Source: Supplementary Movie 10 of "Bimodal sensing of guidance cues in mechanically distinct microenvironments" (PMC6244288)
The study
The authors print thin lines of type-I collagen on polyacrylamide gels of defined stiffness, as parallel lines or crossed grids, let human breast carcinoma cells settle on them, and use inhibitors to test which parts of the cytoskeleton are needed to respond to the lines.

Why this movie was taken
It is part of the formin inhibition tests. MDA-MB-468 cells are on an orthogonal collagen grid in 25 nM smifH2, an inhibitor of formins (proteins that help assemble actin filaments). In these assays drugs are added 5-10 min before cells meet the pattern and kept throughout. Single panel: cells in greyscale transmitted light, unlabelled; red shows the fluorescently tagged collagen lines. Lines are 1 µm wide and 15 µm apart, so the grid serves as a scale. The movie description gives a soft gel (2.3 kPa), but the paper also cites this movie where it discusses stiff grids, so stiffness is slightly uncertain. The methods give one image every 2 min; the printed clock (hours:min) runs from 00:00 to 01:46.

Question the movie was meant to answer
With formins inhibited, how do the cell's shape and edge behave over time relative to the collagen lines?

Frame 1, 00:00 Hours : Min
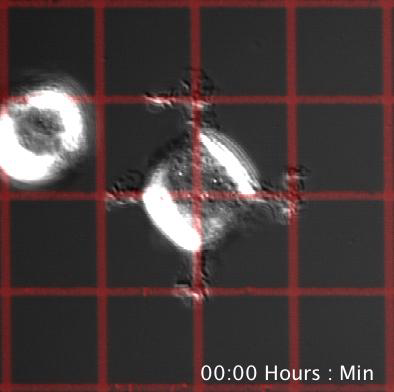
The MDA-MB-468 cell at the centre is already reading the grid: with formins inhibited, it has extended arms along all four collagen lines that cross beneath it. Collagen lines are its intended adhesive path across the gel. Integrins bind the collagen and anchor actin filaments, whose growth pushes the membrane forward, while myosin II pulls on the adhesions. Formins elongate unbranched filaments that build bundles and stress fibres; Arp2/3 makes the branched networks of lamellipodia. The experiment asks whether the cell can still extend along, and conform to, 1 µm lines when formin activity is reduced.

The body remains thick and rounded, about 18-19 µm or 1.2 grid spacings across, but its arms give it a four-pointed shape spanning roughly 30-37 µm. Three arms have reached neighbouring crossings and begun spreading onto the perpendicular lines; the fourth stops just short of one. Their ruffled edges are broader than the lines, suggesting small lamellipodia, probably Arp2/3-driven, that overhang the bare gel yet stay close to collagen. So guided protrusion has not been abolished, although one frame cannot show whether the arms are stable or fluctuating. The neighbouring cell is still round, without clear arms, perhaps because it settled later or adhered poorly.

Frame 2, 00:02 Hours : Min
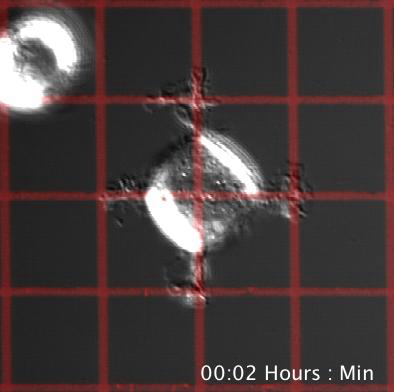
The spread cell keeps its four-armed grip while the thin edges of those arms remodel within two minutes, so with formins inhibited it still turns over protrusions quickly. The arm that had stopped just short of a crossing now touches it, an advance of about 1 µm. Elsewhere the edge fluctuates: at one crossing the broad ruffle has drawn in closer to the collagen, while thin membrane folds bulge over bare gel beside that arm and the opposite one. Probably Arp2/3-branched actin keeps pushing membrane out in all directions, but only the parts whose integrins find collagen are held. The thick body barely changes, so this is edge exploration rather than migration.

The round neighbour has shifted about 12 µm, or 6 µm/min. That is very fast for crawling carcinoma cells, and it shows no protrusions, so it is probably drifting or rolling, which favours poor adhesion over the earlier alternative of late settling alone.

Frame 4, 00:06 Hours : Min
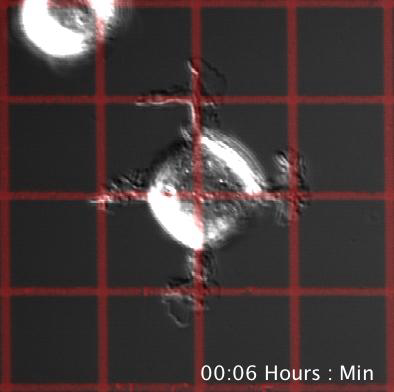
The spread cell is extending along collagen while throwing thin sheets over the bare gel between lines, so reduced formin activity leaves exploration active but only partly guided. One arm tip has crossed its intersection by about 1.5 µm, and a side branch on another arm has lengthened by a similar amount. At the base of that branch, the free membrane spanning the corner has withdrawn until the edge follows the right angle of the two lines. Membrane tension and myosin II probably pull unattached edge inward until collagen-bound adhesions stop it.

Two rounded, faint-edged lobes have meanwhile spread about 4-5 µm off the lines near the tips of opposite arms. Their thin, flat look suggests Arp2/3-driven lamellipodia, though pressure-driven blebs are not excluded. Whether they adhere or retract will be the test.

The cell body stays put, balanced between its arms. The round neighbour left most of the field and came back, and that reversal supports loose drifting.

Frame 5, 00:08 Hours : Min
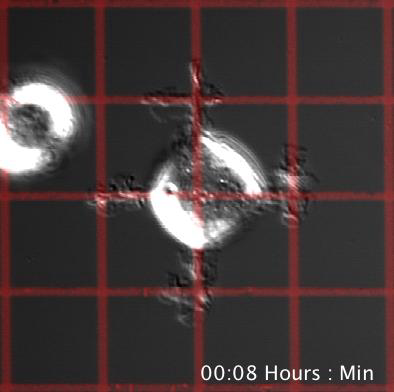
The two thin lobes have answered the test set at 00:06: neither established a lasting foothold on the bare gel. Beside one arm tip the sheet is gone, leaving a narrow tip on its collagen line, and on the opposite arm the rounded lobe has shrunk to a small fold. Loss within two minutes suggests that, without ligand for integrins, actin retrograde flow and membrane tension pull the sheet back. Blebs can also retract this fast, so the lamellipodium-or-bleb question stays open.

Exploration continues: a faint new edge bulges about 3 µm into the corner that had just cleared, so that withdrawal was only temporary. All four arms keep their collagen contacts and the body stays put. With formins inhibited, collagen still selects which protrusions last, even though many start off the lines.

The round neighbour has moved roughly 18 µm, still without arms. Its edge shows small bumps, perhaps blebs, but they could not account for that speed, so drifting remains likeliest.

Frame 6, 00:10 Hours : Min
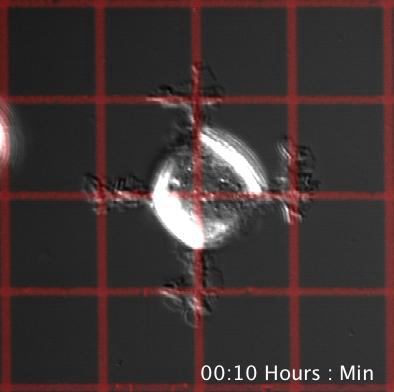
The spread cell is cycling its thin edges through protrusion and withdrawal around fixed collagen contacts. The bulge that entered one corner at 00:08 has already withdrawn, while a new thin lobe, reaching about 2-3 µm off the line, has appeared beside the tip of that same arm, where a sheet was lost earlier. The membrane therefore revisits bare gel after failing to hold there, probably because Arp2/3-driven actin assembly keeps restarting near collagen-bound adhesions. Repeated blebbing could look similar.

Two other arms are fanning out at their crossings. One spreads a ruffle a few micrometres over the perpendicular line and about 1 µm past the crossing; the arm opposite it lengthens a side branch by roughly 1-2 µm. Such small gains may not last. The body holds still over these two minutes, having crept only about 1 µm toward that second arm since 00:00, so with formins inhibited the edge is far busier than the body.

The round neighbour has moved about 11 µm and nearly left the field again, consistent with loose drifting.

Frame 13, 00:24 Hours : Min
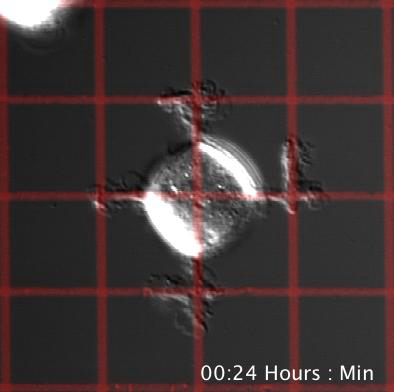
The cell is shifting its balance: the body has moved about 1 µm toward one arm and about 1 µm back from the flanking arm it had crept toward, mostly after 00:14, while the arms redistribute around it. Opposite the arm it approaches, the arm that had reached furthest past its crossing has shortened by about 3 µm. The leading arm now extends a little further, by up to 1 µm, and has regrown a longer side branch along the perpendicular line. Probably adhesions weakened at the shortening tip, letting myosin II tension draw the body the other way, though slow rounding or rocking could also explain so small a move.

At the shortened arm, a straight membrane edge spanned a corner between two collagen lines at 00:22, then became ruffled again, suggesting brief tension between attached points. A third arm has thinned along its line. All four arms still hold, so with formins inhibited the cell remodels its grip without releasing it.

A round cell, perhaps the same neighbour, re-entered elsewhere, still drifting.

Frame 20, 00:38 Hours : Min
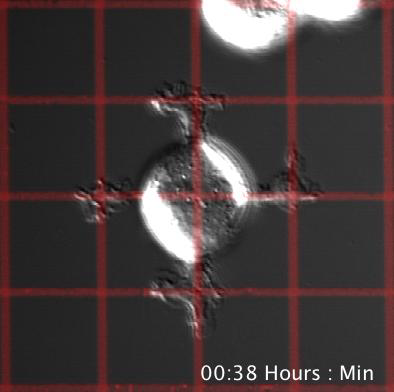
The cell's balance has swung again, now toward the flanking arm that had thinned at 00:24. The body has moved roughly 1 µm that way, and that arm's tip has regrown about 2.5 µm, to some 4-5 µm past its crossing. The body was already moving by 00:32, while most of the regrowth along the line appears by 00:34, so the new tip probably did not start the pull; a weakened grip on the opposite side could have. There, the longer arm's side branch has narrowed and shortened, and since 00:34 a thin triangular sheet has spanned the corner at its base. Along the other axis, the body went on about 1 µm toward the arm that led at 00:24, then gave most of that back by 00:38. These small reversals look like a tug-of-war between arms rather than directed travel.

At another crossing, off-line lobes came and went until the tip lay closer to its lines, leaving a smoothly concave edge across one corner. That arc suggests contractile or membrane tension between collagen-held points, so formin inhibition has not visibly abolished it.

Two rounded cells have drifted in together without arms.

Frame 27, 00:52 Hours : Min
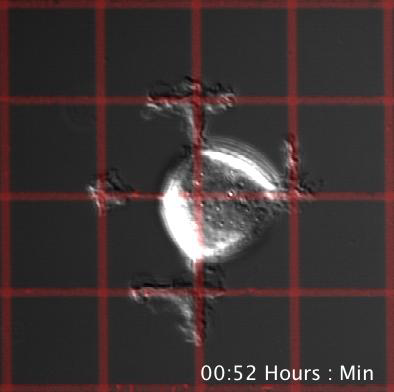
The cell is pulling its body toward the arm with the long side branch, the one it had been backing away from at 00:38, and now by about 3 µm instead of 1 µm. The slide starts gradually, runs mainly through 00:40-00:48, then stalls. That arm's tip hardly advances; the body tapers into its shaft, so traction on existing collagen adhesions, probably myosin II-driven, explains this better than new outward growth. The opposite arm has lost about 2 µm at its tip and its shaft has become too thin to resolve, yet its ruffled end still sits at its crossing, suggesting it is stretched but not released.

The two flanking arms have lengthened their side branches along collagen, one by nearly 3 µm, mostly by 00:50, with a thin sheet spanning the corner below it. Off-line lobes again came and went.

So with formins inhibited the cell can shift its body, although it has not left its original crossing. The drifting cells are gone.

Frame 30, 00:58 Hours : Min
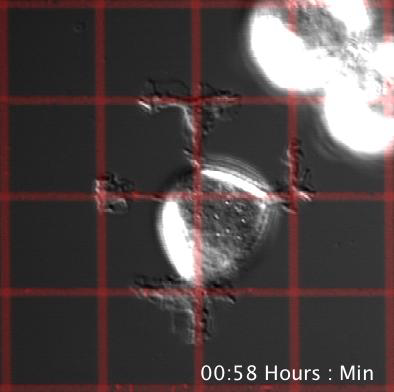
The cell has changed the direction of its pull: its body has slid about 3 µm toward the flanking arm with the corner sheet, starting slowly and running mainly after 00:54. That arm's tip does not advance, so the body is probably again being hauled on existing collagen adhesions by myosin II. It has also backed off about 1 µm from the arm that led at 00:52, so this is a swing between competing grips rather than sustained travel. The arm opposite the pull has a longer exposed shaft, yet its branches still hold their collagen line, one about 1 µm longer.

At the former leading arm, a thin sheet spread 3-4 µm over bare gel along the side branch, then largely collapsed by 00:58. Its broad, flat shape favours a lamellipodium over a bleb here. With formins inhibited, collagen still decides which protrusions last.

A cluster of armless, rounded cells has drifted in, too late to have triggered the slide.

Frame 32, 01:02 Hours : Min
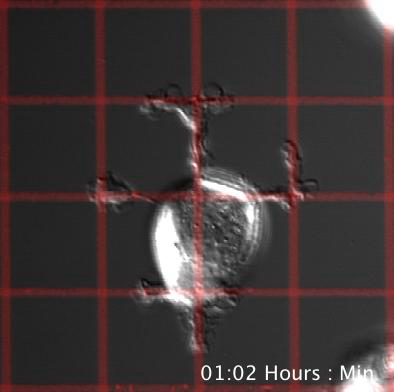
The cell is continuing its pull toward the arm that was hauling the body at 00:58, so this swing has lasted longer than that note implied. The body's rear edge has followed by about 2 µm, and its thick front now overlaps the next crossing. That arm's tip has also gained roughly 1 µm along collagen, so traction, probably from myosin II, is now joined by modest outgrowth. The thin sheet beside it has shrunk into a wedge narrowing toward the line.

The body has also backed about 1-2 µm away from the arm that led at 00:52, exposing more of its shaft, and the shaft opposite the pull has lengthened too. Both still hold their collagen, so they probably stretch under load rather than release. With formins inhibited the cell displaces its body, but its rear still covers the original crossing.

Off-line exploration continues: a flap on one side branch appeared at 01:00 and was gone by 01:02, while small rounded loops, perhaps ruffles or blebs, rise at two arm ends. The armless cells have drifted away from it, yet the slide persists.

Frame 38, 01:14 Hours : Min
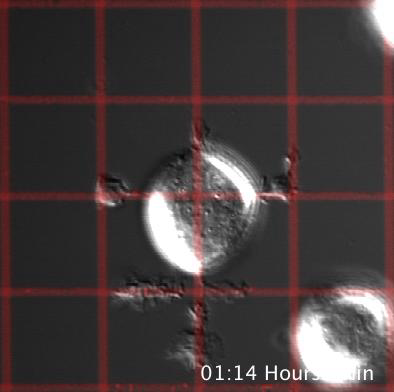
The stretched arm opposite the pull has now released its far crossing, after holding while the body moved almost another 1 µm away from it by 01:06. Its side branches shrank first, from about 01:06; by 01:10 the tip had slipped off the crossing, and it now ends about 3 µm short. The body turned round as the branches collapsed and slid back about 4-5 µm toward that same arm, mainly between 01:08 and 01:12, so it is rounder and nearly centred on its original crossing.

So release did not free the body to go further. The retracting arm probably contracted and was reabsorbed, while the flanking arms, still gripping collagen, helped pull the body back. Flow around drifting cells might have helped, but the branches began shrinking before those came near.

The former leading arm held on as its shaft thinned: one side branch gained about 4 µm along collagen and its tip about 2 µm, with a faint sheet over bare gel. With formins inhibited, guided outgrowth continues even as the body moves the other way.

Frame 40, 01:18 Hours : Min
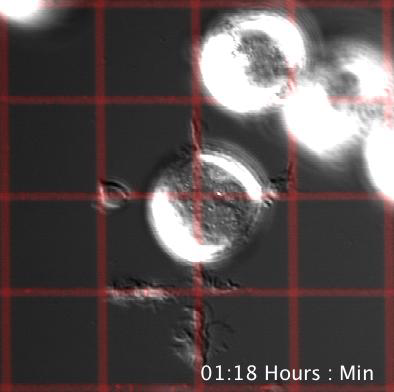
The cell is withdrawing its thick rear edge from the long-branched arm, by about 1.5-2 µm and mainly after 01:16, while its opposite edge hardly moves. The body therefore becomes rounder rather than sliding, and also shifts about 1 µm toward one flanking arm. Cortical myosin II tension probably drives this rounding. The arm being approached shortens, and its side branch loses roughly 2 µm, so its tip is not growing out to lead the shift.

The long-branched arm keeps its collagen grip: one branch lengthens by about 1 µm, mostly by 01:16, while the other shortens. At its end, thin folded sheets reach 4-5 µm over bare gel on both sides of the line. Some off-line membrane has been there since 01:14, outlasting the earliest lobes, although continual renewal could explain that without adhesion to the gel.

The arm that released its crossing has not regained it. A drifting cluster has arrived nearby, so flow may have contributed to the later changes.

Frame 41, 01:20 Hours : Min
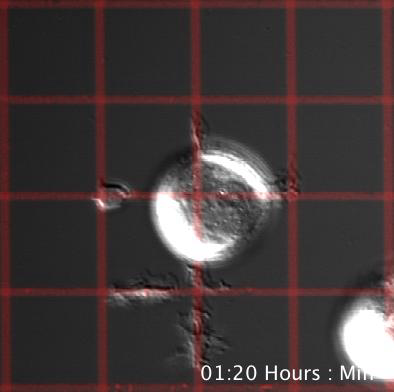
The cell is rebuilding its hold at the flanking arm that shortened at 01:18, so that shortening was brief. There, membrane had touched only the near side of the perpendicular collagen line; within two minutes it has filled in across the line and about 1 µm beyond. The body edges a little under 1 µm the same way, continuing a slow drift of roughly 1.5-2 µm since 01:14. Probably Arp2/3-driven actin growth restarted beside surviving collagen adhesions, while tension through them keeps drawing the body over.

The arm that released its crossing regrows about 1 µm along its line but remains short of the crossing. At the long-branched arm, the shorter branch loses roughly 1 µm, while the thin sheets become jagged and ridged and draw in slightly on one side. That suggests partial folding back rather than firm adhesion to bare gel, though they are not gone.

The drifting cluster has left and another round cell has come in on the far side, but the spread cell keeps its own slow course. Its collagen grip probably resists whatever carries the loose cells, although a small effect of flow is not excluded.

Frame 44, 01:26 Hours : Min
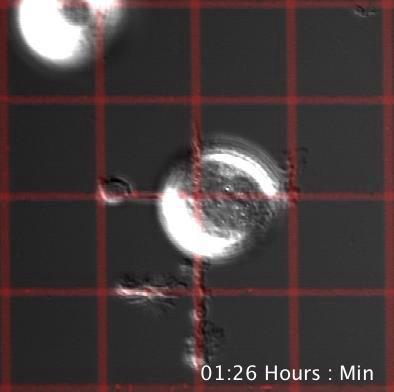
The cell is consolidating on the flanking arm that rebuilt its hold at 01:20. That arm's side branch grows steadily by about 2-3 µm along its collagen line, with a small flap beside the tip, while the body edges roughly 1 µm further toward it, making some 2.5 µm since 01:14. New collagen-bound adhesions probably give actomyosin a firmer purchase there, and the steady course makes this a real swing rather than jitter.

The other arms lose ground. The opposite arm exposes more shaft and its lobe draws in toward its crossing; the arm that released its crossing gives back about the 1 µm it had regained. On the long-branched arm, the shorter branch nearly disappears and the longer one shortens by about 1 µm. Its persistent sheets shrink into clumped, rounded folds, arguing against firm adhesion to bare gel. With formins inhibited, the cell still redistributes protrusion among collagen lines.

Loose cells pass nearby, so flow may contribute to the shift.

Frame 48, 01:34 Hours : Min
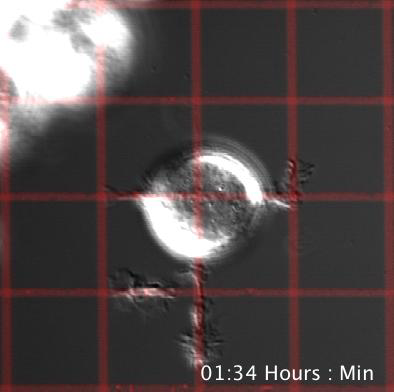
The cell has swung away from the flanking arm it seemed to be consolidating on at 01:26, so that purchase was brief. The body slides about 2 µm toward the opposite arm, slowly at first and fastest after 01:32. That arm's rounded lobe moves first: it flattens at 01:30, travels along its collagen line and merges with the body by 01:34, leaving a fine taper that nearly reaches the crossing. The arm is therefore contracting rather than advancing, probably because actomyosin reels in the lobe after its tip adhesions weaken, while remaining contacts draw the body along.

The trailing arm stretches into a taut strand, still attached beside its crossing. Its side branch was still lengthening along collagen until 01:28, then loses about 2 µm, so its decline follows the start of the body's reversal. The arm that had released its crossing is no longer distinct beyond the body. The long-branched arm holds, refanning ridged sheets over bare gel, which fits continual renewal rather than adhesion. With formins inhibited, grip keeps turning over. Loose cells moved in nearby, so flow may contribute.

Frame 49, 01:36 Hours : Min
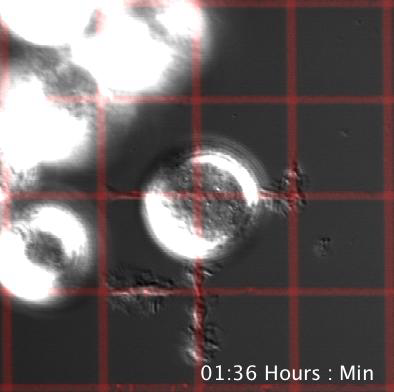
The cell has stopped its slide and is reinforcing the arm that was being stretched. The thick edge nearest that arm draws in by about 1 µm while the opposite edge barely moves, so the body becomes rounder rather than travelling on. Meanwhile the taut strand has widened into a ridged sheet reaching the crossing, with membrane now hugging both sides of the perpendicular collagen line. So the strand at 01:34 was not a step toward detachment: its surviving adhesions probably restarted Arp2/3-driven actin growth, although slackening and folding of stretched membrane could add to the widening.

The long-branched arm keeps its collagen contacts but trades fine spikes at its tip for a rounder fold, and broad ridged sheets still flank its side branch, again consistent with renewal. The contracted arm remains only a fine taper. With formins inhibited, the edge can rebuild a weak hold within two minutes. Loose cells have crowded closer without visibly touching it, so flow may have helped move the body.

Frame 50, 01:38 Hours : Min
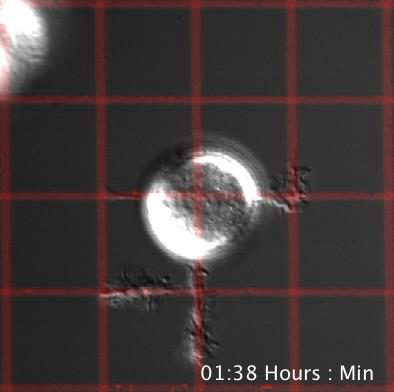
The cell is now holding its body still while it rearranges membrane at the ends of its arms, so the pause after the last swing persists. On the long-branched arm, the side branch gains about 1 µm along its collagen line and now reaches the next crossing, while the ridged sheets beside its tip draw in toward the line. Growth on ligand and withdrawal from bare gel thus occur together at one tip, which fits integrin adhesions keeping what Arp2/3-driven actin probably pushes out.

The rebuilt flanking arm still covers its crossing. Its sheet has withdrawn from one corner, leaving a sharp, probably tensed edge, while folded membrane fills the opposite corner and spreads about 1 µm further beyond the perpendicular line. The contracted arm keeps its fine taper, which curves toward the perpendicular line as if still tethered near the crossing.

Most loose cells have been swept away without the body following, so flow matters little here, although that does not exclude a contribution to the earlier slide.

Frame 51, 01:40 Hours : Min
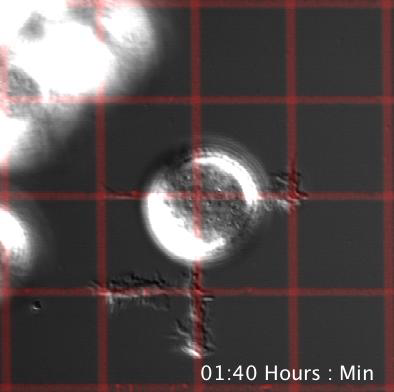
The cell keeps its body still while one branch passes its next collagen crossing. The side branch of the long-branched arm, which had just reached that crossing, now extends about 1.5-2 µm beyond it as a thin, ragged tip along the same line. The main tip of that arm backs off by about 1 µm and splays into narrow spikes over bare gel. Gain and loss within one arm suggest local control by adhesion and actin assembly. The spikes could be filopodia, built by residual formin or Ena/VASP activity, or folds left by a retracting sheet; two minutes cannot separate these.

At the rebuilt flanking arm, the off-line membrane has drawn in on the far side of the perpendicular line, leaving a short point along the collagen beyond the crossing. The fine taper still holds. A large loose cluster has drifted in while the body stays put, so flow again has little visible effect.

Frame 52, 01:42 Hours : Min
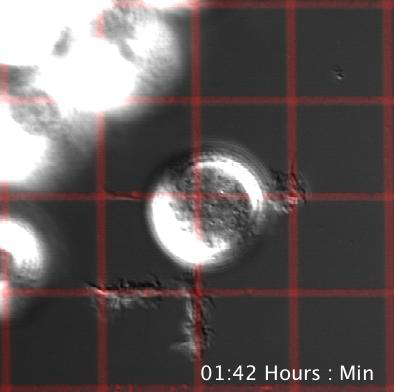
The cell stays anchored but reworks the loose membrane at its arm ends. On the long-branched arm, the spikes beside the main tip have given way to a pale flap reaching about 3-4 µm over bare gel. This fits folds in a moving sheet better than lasting filopodia, though brief filopodia remain possible. Along its side branch, ridged membrane has drawn in toward the collagen near the base, while the ragged tip still holds beyond the crossing, so that advance has survived two minutes. At the rebuilt flanking arm, the short point has broadened into a small fan past the perpendicular line, probably renewed Arp2/3-driven growth.

The body edges less than 1 µm away from the fine taper, whose far end stays put as more of it is exposed. Myosin II pulling on the other arms could do this, but the loose cluster drifts about 4 µm in the same general direction, so my 01:40 dismissal of flow was too firm.

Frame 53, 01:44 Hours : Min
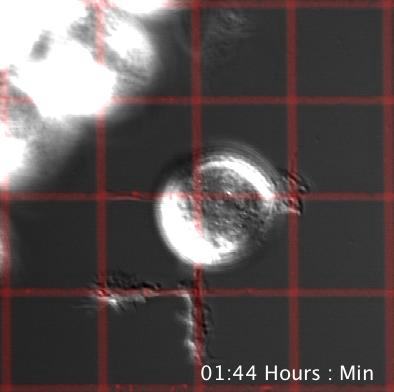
The cell is now clearly shifting its body toward the rebuilt flanking arm, by about 1-1.5 µm in two minutes, extending the slight movement seen at 01:42. That arm's outer edge barely advances while the shaft between body and crossing shortens, so the body is probably being hauled by myosin II on existing collagen adhesions. The loose cluster has meanwhile moved about 3-4 µm the opposite way, so the flow suggested at 01:42 is a less likely driver here. The fine taper stays put on its collagen line as the body leaves it, and its link to the body thins almost to the limit of detection. It therefore looks like a retraction fibre left behind rather than an arm holding the body back.

On the long-branched arm, the pale flap beside the main tip has collapsed into small rounded folds along the collagen, another failed foothold on bare gel. The side branch gathers its membrane around the next crossing, with a ridged sheet reaching 2-3 µm off the line, while its middle thins nearer the base. With formins inhibited, the edge still renews itself quickly, with collagen holding it.

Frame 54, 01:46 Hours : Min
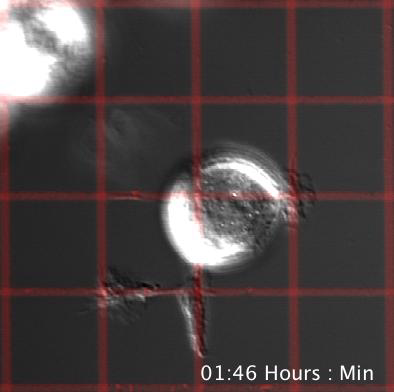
The cell is still hauling its body toward the rebuilt flanking arm, by about 1 µm, slower than at 01:44. That arm's thin fan now also advances about 1 µm over bare gel, so outgrowth accompanies the pull, probably by myosin II on collagen adhesions. The loose cluster moves away in the opposite direction, further weakening flow as the cause. The fine taper no longer follows: a gap of about 2 µm, with no visible membrane, separates it from the body, so it has probably been shed on the collagen as a retraction fibre, unless a thread too thin to resolve remains. The small knot on that line belongs to the printed collagen and is not a cell anchor.

On the long-branched arm, the main tip backs off by about 1 µm and its ruffled side becomes a smooth, straight edge running to the side branch's base, probably membrane tensed between collagen-held points. The side branch gives up about 1 µm of its reach beyond the crossing, so that advance lasted only a few minutes, while a ridged sheet fans 4-5 µm off the line.

Over this movie, formin inhibition leaves a restless edge and a rounded, swinging body that still covers its original crossing. Collagen selects the longest-lasting contacts, but even these turn over.

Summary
The spread MDA-MB-468 cell grips collagen through adhesions, probably integrin-based, at the ends of thin arms while its thick body hangs between them. Probably Arp2/3-driven actin renews the membrane at those ends, and myosin II tension pulls through whichever contacts hold; no molecule is imaged.

At 00:00 four arms follow the lines crossing beneath the body. Through 00:10 thin lobes spread over bare gel and mostly vanish within minutes. The body rocks by 1-2 µm between arms until 00:38, then slides about 3 µm toward one arm by 00:48, and 5-6 µm toward another from 00:52 to 01:06. The arm opposite that pull leaves its far crossing by 01:10 and the body slides back 4-5 µm. It then swings about 2.5 µm toward a flanking arm by 01:26 and back by 01:34, when the opposite arm contracts to a fine taper. From 01:42 to 01:46 the body shifts toward the rebuilt flanking arm again. It ends rounder, with two substantial arms, only about 3-4.5 µm from its starting position, still covering its original crossing. Loose cells drift past without spreading.

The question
The movie answers partly. With the formin inhibitor present, the cell keeps a rounded body 18-20 µm across and sends ruffled arms along collagen, turning at crossings onto perpendicular lines (00:00, 00:24, 01:14). The edge is only loosely aligned: sheets repeatedly overhang bare gel, but most withdraw, and the longest-lasting contacts follow collagen. These too can be lost (01:10, 01:34), and the body swings between arms without sustained migration (00:52, 01:06, 01:46). Thus contact guidance persists in this cell. The paper's untreated movie on a stiff grid gives a comparison: a cell with a round body and four short arms at 00:33 flattens into a broad polygon between the lines by 01:45, although some neighbours stay round. Failure to flatten could therefore be a drug effect, but softer gel or cell variation could explain it too. The paper's second inhibitor movie also shows a thick body with busy arms along collagen.

The drug is a caution. SMIFH2 inhibits formins at 5-15 µM and at tens of micromolar also suppresses myosin II contraction (PMC8121067), and a related contact guidance study lists 50 µM (PMC6226003). At a true 25 nM little inhibition would be expected; if the unit is a slip, weakened myosin could contribute.

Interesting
1. The cell goes from four substantial arms to two while its body rounds (00:24, 01:14, 01:46). Arms may compete for limited actin, membrane or adhesion; early mitotic rounding or weakening adhesion could also explain it. The loss is clear, the cause uncertain. Longer imaging with DNA and paxillin markers, plus laser cutting of one arm, would separate these.

2. Membrane ruffles and branches most at arm ends and crossings, while shafts between them become thin (00:24, 01:14). Crossings may concentrate adhesion and Arp2/3 activity. I am moderately confident of the pattern, not the mechanism. Varying grid spacing while imaging Arp2/3 and adhesions, with CK-666 to inhibit Arp2/3, would test it.

3. A thin strand remains on collagen after one arm contracts, and by 01:46 a gap of about 2 µm without visible membrane separates it from the body. It is probably a shed retraction fibre; a connection too fine to resolve remains possible. I have moderate confidence in separation. A membrane dye, integrin labelling and higher-resolution imaging could show continuity, and whether later arms reuse the track.

